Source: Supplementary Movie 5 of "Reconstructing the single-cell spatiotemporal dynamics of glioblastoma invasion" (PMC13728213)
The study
The authors implant patient-derived human glioblastoma cells into the brains of immunodeficient mice, cut 300 µm living brain slices once tumours have grown, and film them for days by confocal microscopy to track how single tumour cells move and change shape.

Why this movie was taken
It belongs to an experiment testing the role of microglia. Slices carrying U3013MG tumour cells were left as controls or given clodronate, a drug used to deplete myeloid cells including microglia. Green is GFP in the tumour cells. Red is tomato lectin–DyLight 594, which labels blood vessels (endothelial cells) and also microglia/macrophages. Nine panels: columns are control, 50 µM and 100 µM clodronate; rows are cortex, corpus callosum and striatum (the region is printed only on the control panels; the rows are presumed to share it). Images are 10X maximum projections. Stated interval 0.77 h; printed clock 0.8 to 117.0 h. No scale bar is visible.

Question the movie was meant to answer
Does clodronate change the red-labelled cells, and do the tumour cells' movement and shape differ between treated and control slices?

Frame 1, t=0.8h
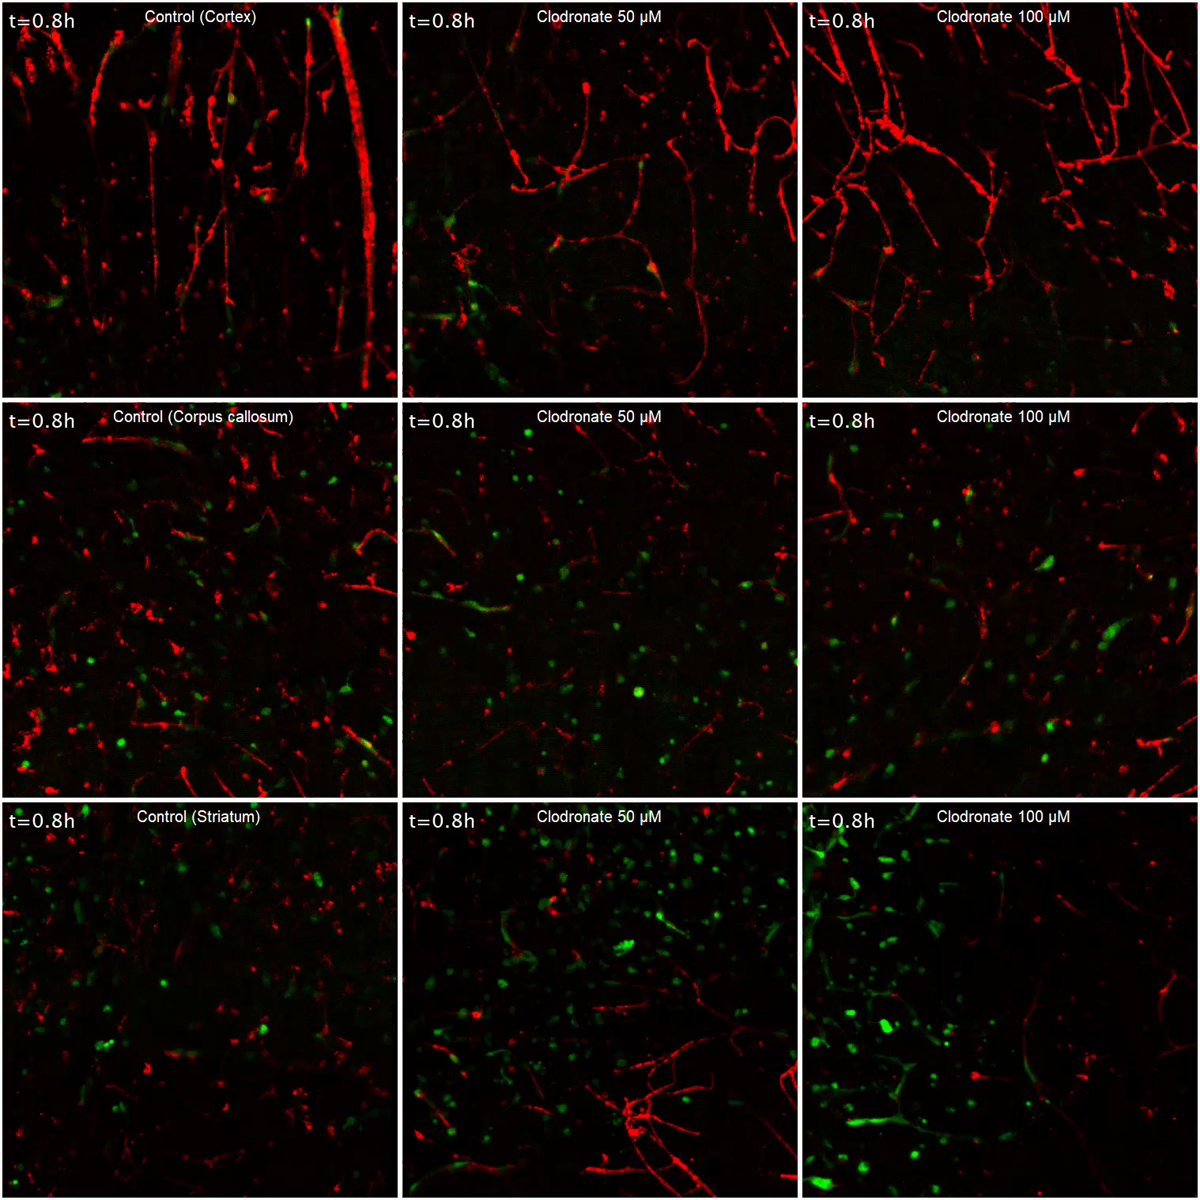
Human glioblastoma cells are sharing living mouse brain tissue with blood vessels and microglia, and the experiment asks whether their invasion depends on those microglia. GFP marks the tumour cells. Tomato lectin binds sugar chains on both endothelium and microglia/macrophages, so shape has to separate them: long, branching tubes are vessels, while short, compact or stubby bodies are probably myeloid cells, although vessel fragments crossing the slice can look similar. In other work, glioma cells use vessels and white-matter fibres as tracks, and microglia can promote invasion. Phagocytes take up clodronate and convert it to a toxic ATP analogue that blocks mitochondrial nucleotide exchange and kills them.

At 0.8 h, cortex is dominated by vessels, in control mostly parallel penetrating ones, with few tumour cells. Callosum and striatum hold more, many rounded and others stretched along lectin-positive vessels, as expected of perivascular invaders. In the 100 µM striatum, tumour cells crowd one side and some form branching strands, probably along vessels.

Compact lectin-positive bodies are already denser in control than in treated tissue, in callosum (about 50 against 30–40) and more so in striatum (about 36 against 17 at 50 µM and 9 at 100 µM). That could be early depletion, but the time of dosing is not given and the slices differ in vessels and tumour load, so each panel's change over time is the fairer test.

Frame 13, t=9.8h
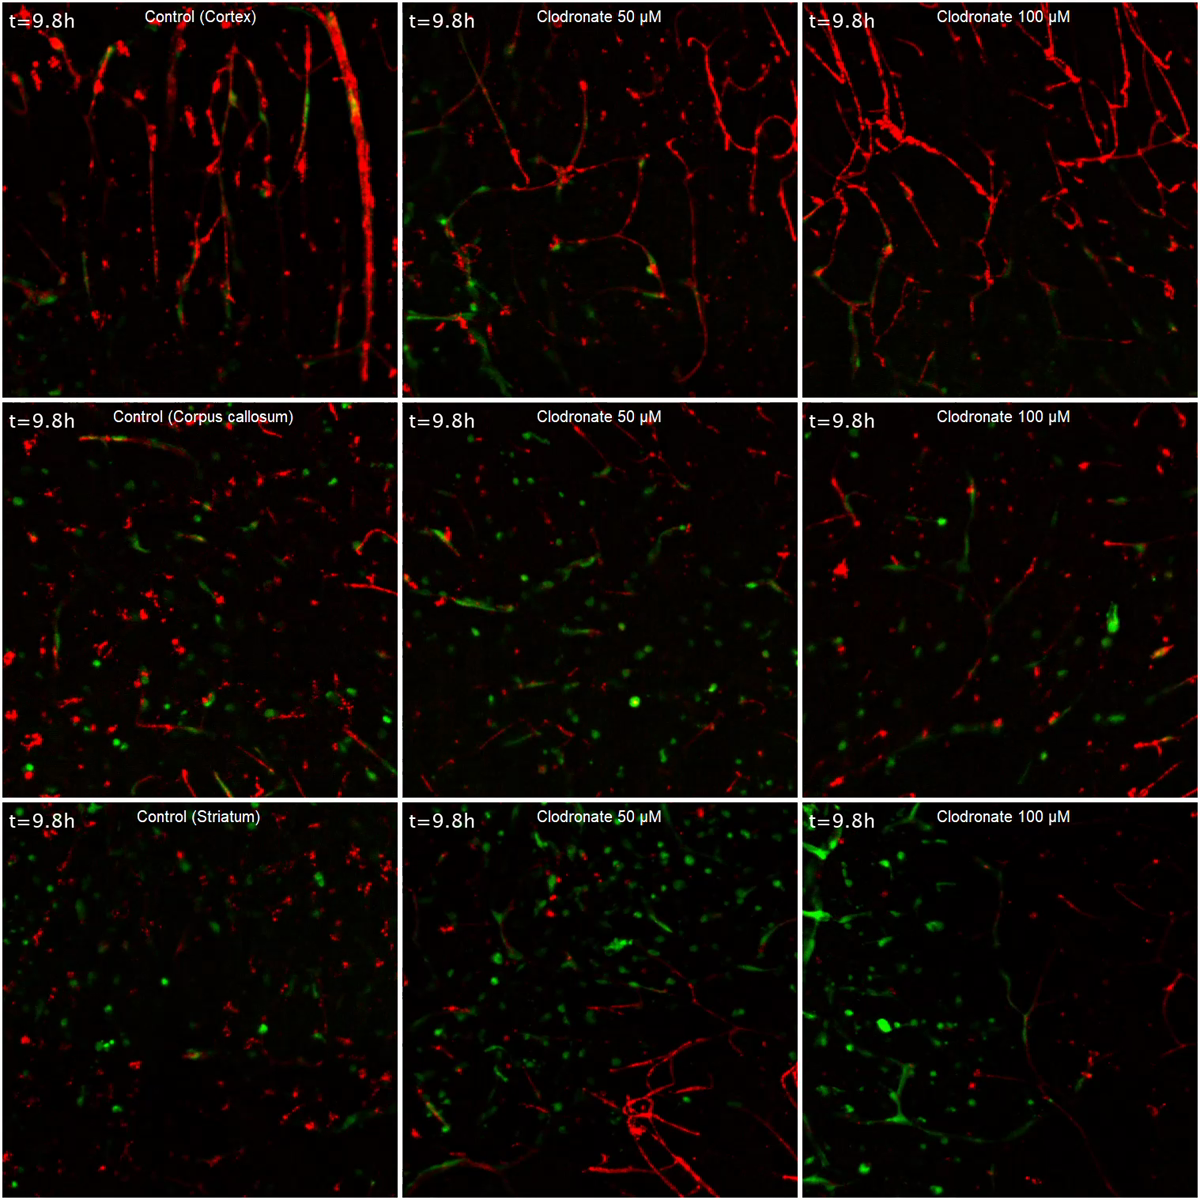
The tumour cells are taking up perivascular positions in treated and control slices alike, so clodronate has not blocked this early invasion step. In control cortex, GFP now runs along several penetrating vessels that carried little before. In 50 µM cortex, tumour cells beside a vessel tangle gradually extend long, branching strands, and in both treated callosa more cells are spindle-shaped, several lying along vessels. A thin vessel beyond the crowded side of the 100 µM striatum also gains GFP-positive cells. The vessel network barely shifts, so these are real cell movements. Probably the cells adhere to the vessels' basement membrane and pull themselves along it; many rounded cells, especially in control striatum, stay put.

Compact lectin-positive bodies in control callosum change position between frames and become rounder and more clustered, which supports their being microglia or macrophages. Nearly half of the larger ones shift clearly from one frame to the next. Without drug, this probably reflects activation by slicing, so rounding alone cannot be read as clodronate toxicity. In the treated callosa such movers are few, only one or two at a time. One of them, a large irregular body, enters the 100 µM callosum by about 3 h and keeps moving, so at least some myeloid cells are alive there.

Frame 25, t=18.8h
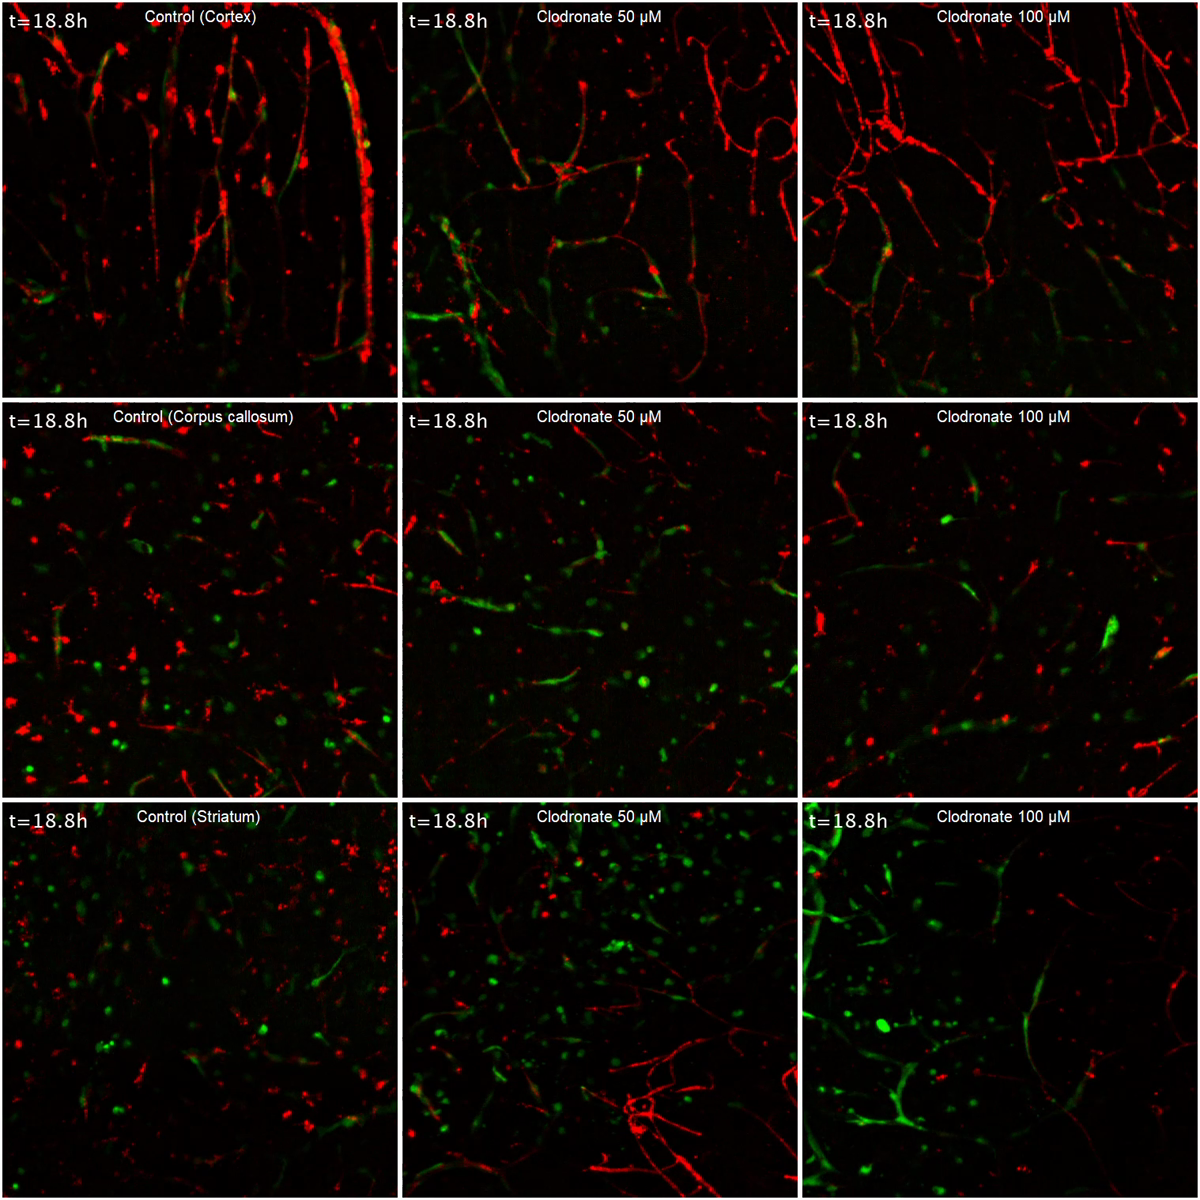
The tumour cells are now using vessels as invasion tracks in all three cortical slices. At 100 µM, GFP-positive spindles occupy deeper vessel branches that earlier carried little signal. At 50 µM, they line more of the network around the tangle. In the 100 µM striatum, elongated cells strengthen along the thin vessel beyond the crowded tumour side, with another farther along it, so the drug has not stopped this outward spread. Probably a leading process grips the vessel wall and actomyosin contraction draws the body after it. Control striatum also gains some long cells, though many rounded ones there stay put and could be quiescent or dying.

Microglia or macrophages probably remain motile in control callosum, where compact lectin-positive bodies keep regrouping. At 100 µM, one such body in the callosum shifts and changes shape over these hours, suggesting that at least some myeloid cells survive. The control-callosum bodies still look denser, but that gap was there at the start, so depletion is not yet demonstrated.

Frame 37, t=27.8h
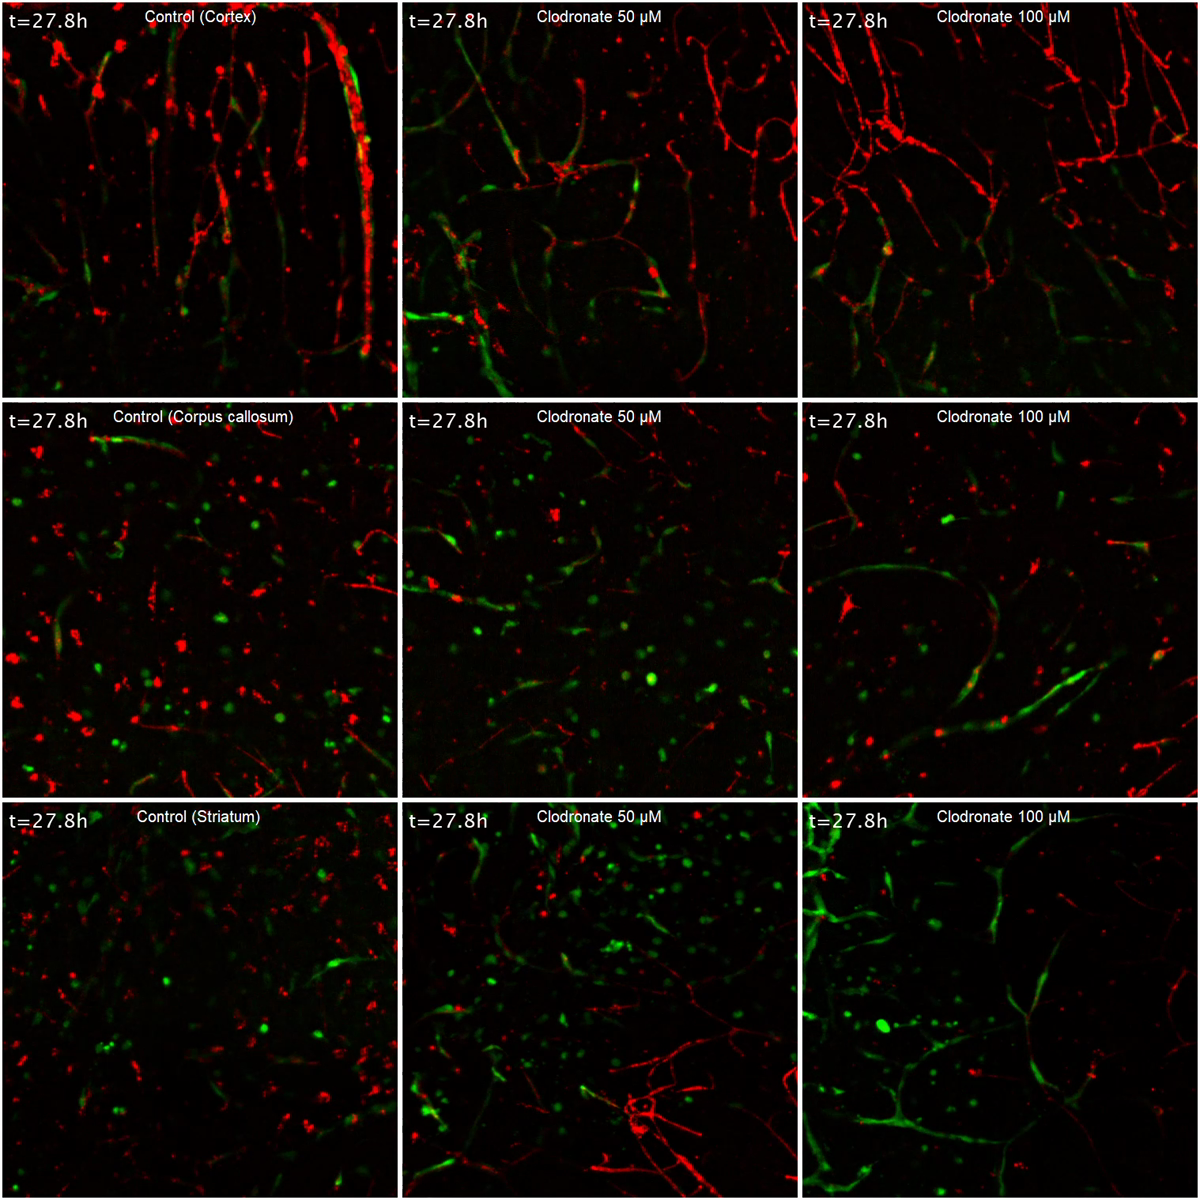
At 100 µM, tumour cells are switching from compact to stretched, migratory forms, so clodronate has not disabled their motility machinery. In the callosum, a bright compact GFP-positive cell first shifts toward a faint tumour-cell strand, then from about 25 h lengthens into a long spindle beside it. Such a change probably reflects a cell gripping a linear guide and polarising actomyosin along it; the guide could be a weakly stained vessel or a myelinated fibre. Tumour cells also fill a curved path above it that carried little GFP. In the 100 µM striatum, the branching strands extend away from the crowded side. Many rounded cells in control callosum and striatum remain rounded, but one slice per condition cannot show that the drug causes this difference.

Myeloid cells probably survive at both doses. In 50 µM callosum, one lectin-positive body crawls in from the edge of the field, crosses a tumour spindle at about 20–22 h and halts just beyond it by about 24 h, a stop-and-go behaviour that a fixed vessel fragment could not show. The 100 µM body noted earlier moves again and becomes more irregular. Control-callosum bodies keep regrouping, without clear loss.

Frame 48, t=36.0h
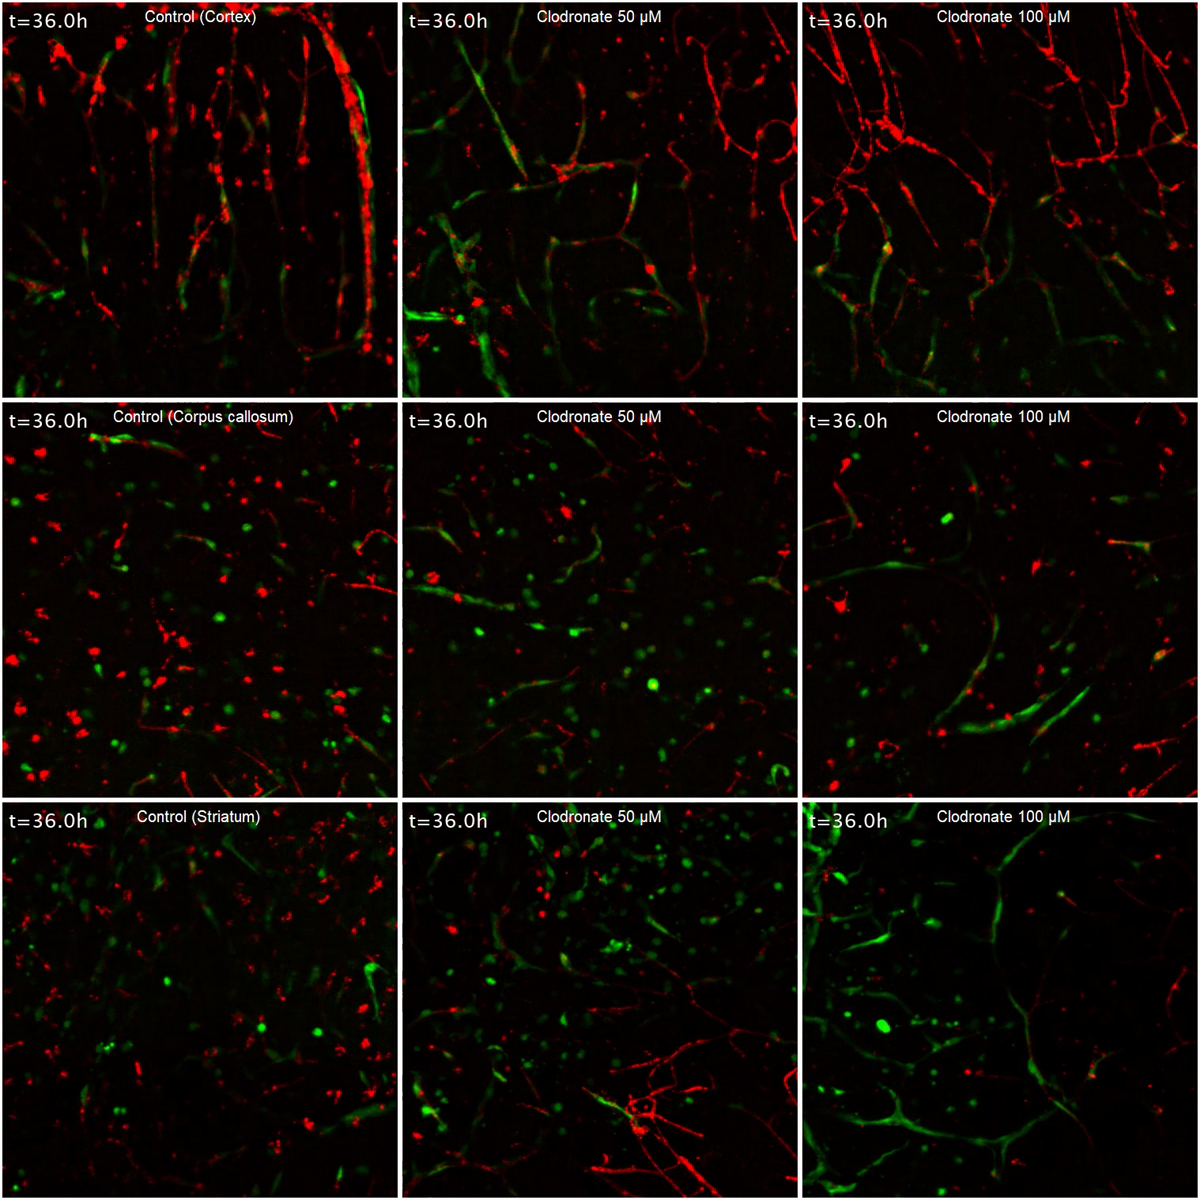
Tumour cells are steering as well as gliding, and control cells now show this as clearly as treated ones. In control striatum, a bright spindle keeps its axis until about 31 h, spreads into a branched, triangular form near 32 h, then narrows again nearly perpendicular to its old axis. It has probably put out competing protrusions, kept one and retracted the others. A spindle in control callosum slides along its own length and leaves its site by about 32 h, although departure in depth is possible. Motility therefore did not depend on the drug.

In the 100 µM striatum, a spindle on the thin vessel bunches up at a branch point around 31–33 h, then brightens the segment beyond, suggesting a pause while it chose a branch. In 100 µM callosum, part of the curved path empties, exposing a faint lectin-positive line, so a vessel probably guided those cells.

Compact lectin-positive bodies persist at both doses, and those in control callosum keep rearranging; progressive depletion is still not evident.

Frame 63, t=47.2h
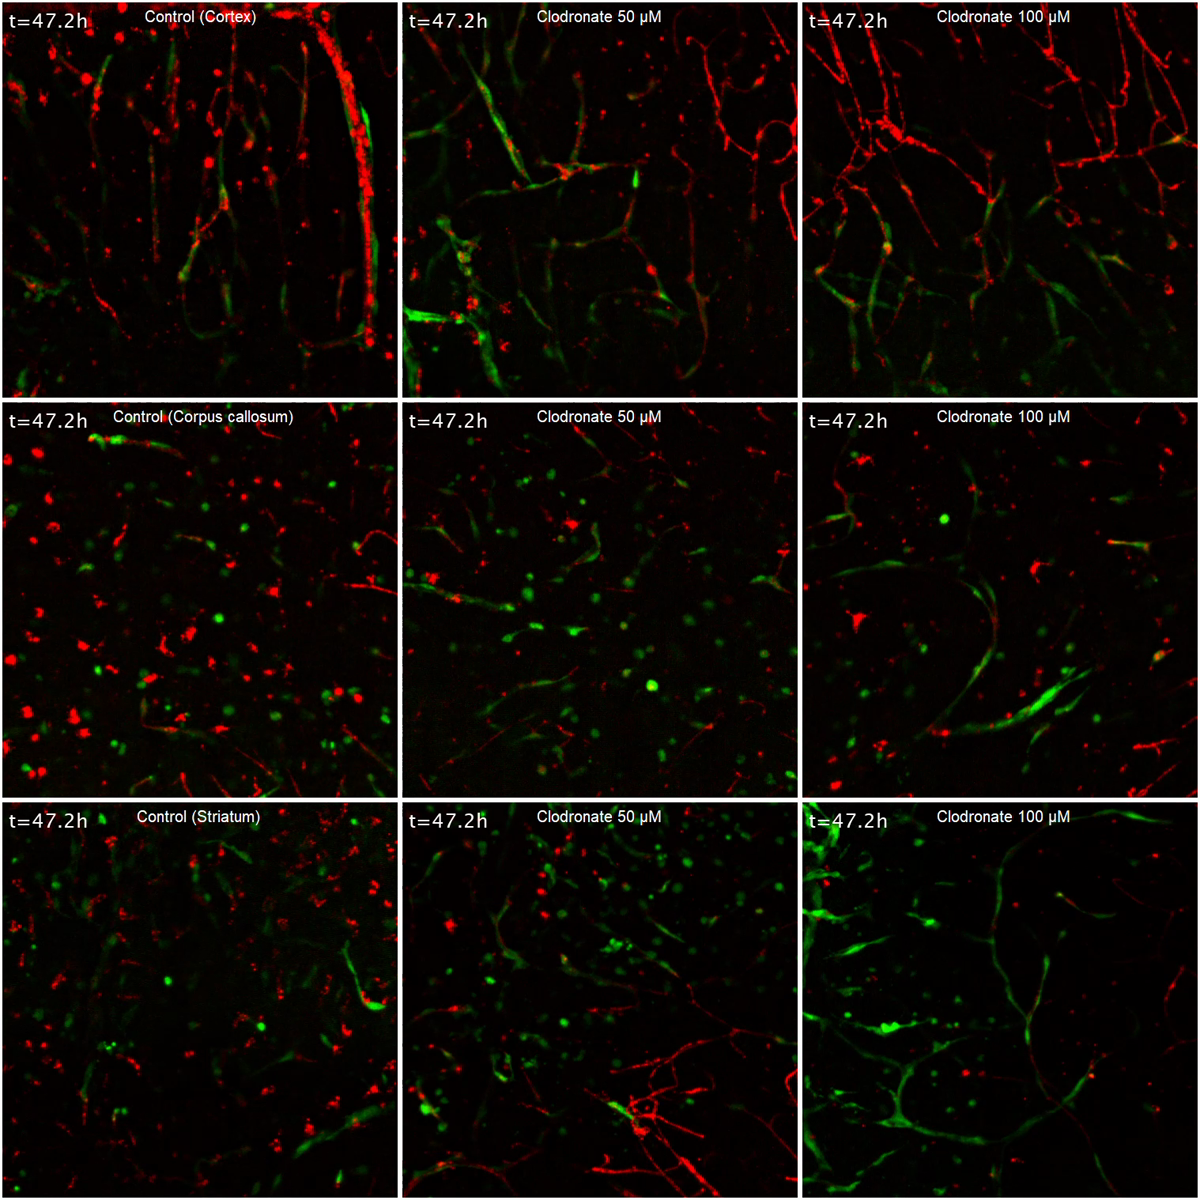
Tumour cells keep choosing between routes, and at 100 µM they now re-enter a vessel arm they had abandoned. In the striatum, GFP ran along the second arm of the fork on the thin vessel until about 31 h, left it as a nearly bare lectin-positive line from about 33 to 42 h, and fills it again from about 43 h, so the same vessel segment is used in successive waves. A branching strand below extends toward another lectin-positive spot. A bright rounded cell nearby stretches out after 36 h, so at least some rounded cells are viable and can polarise; recovery from division is possible but unseen.

In 100 µM callosum, the long spindle and neighbouring strand become a thicker, brighter bundle of side-by-side strands, probably as more cells join a shared set of guides, while one cell slides down the curved vessel. The control striatum spindle again bends and turns before extending a long process, so reorientation is recurrent.

The 100 µM callosal lectin-positive body elongates, trails a tail, then becomes star-shaped at a new position. That supports a living, motile microglia or macrophage; myeloid depletion remains undemonstrated.

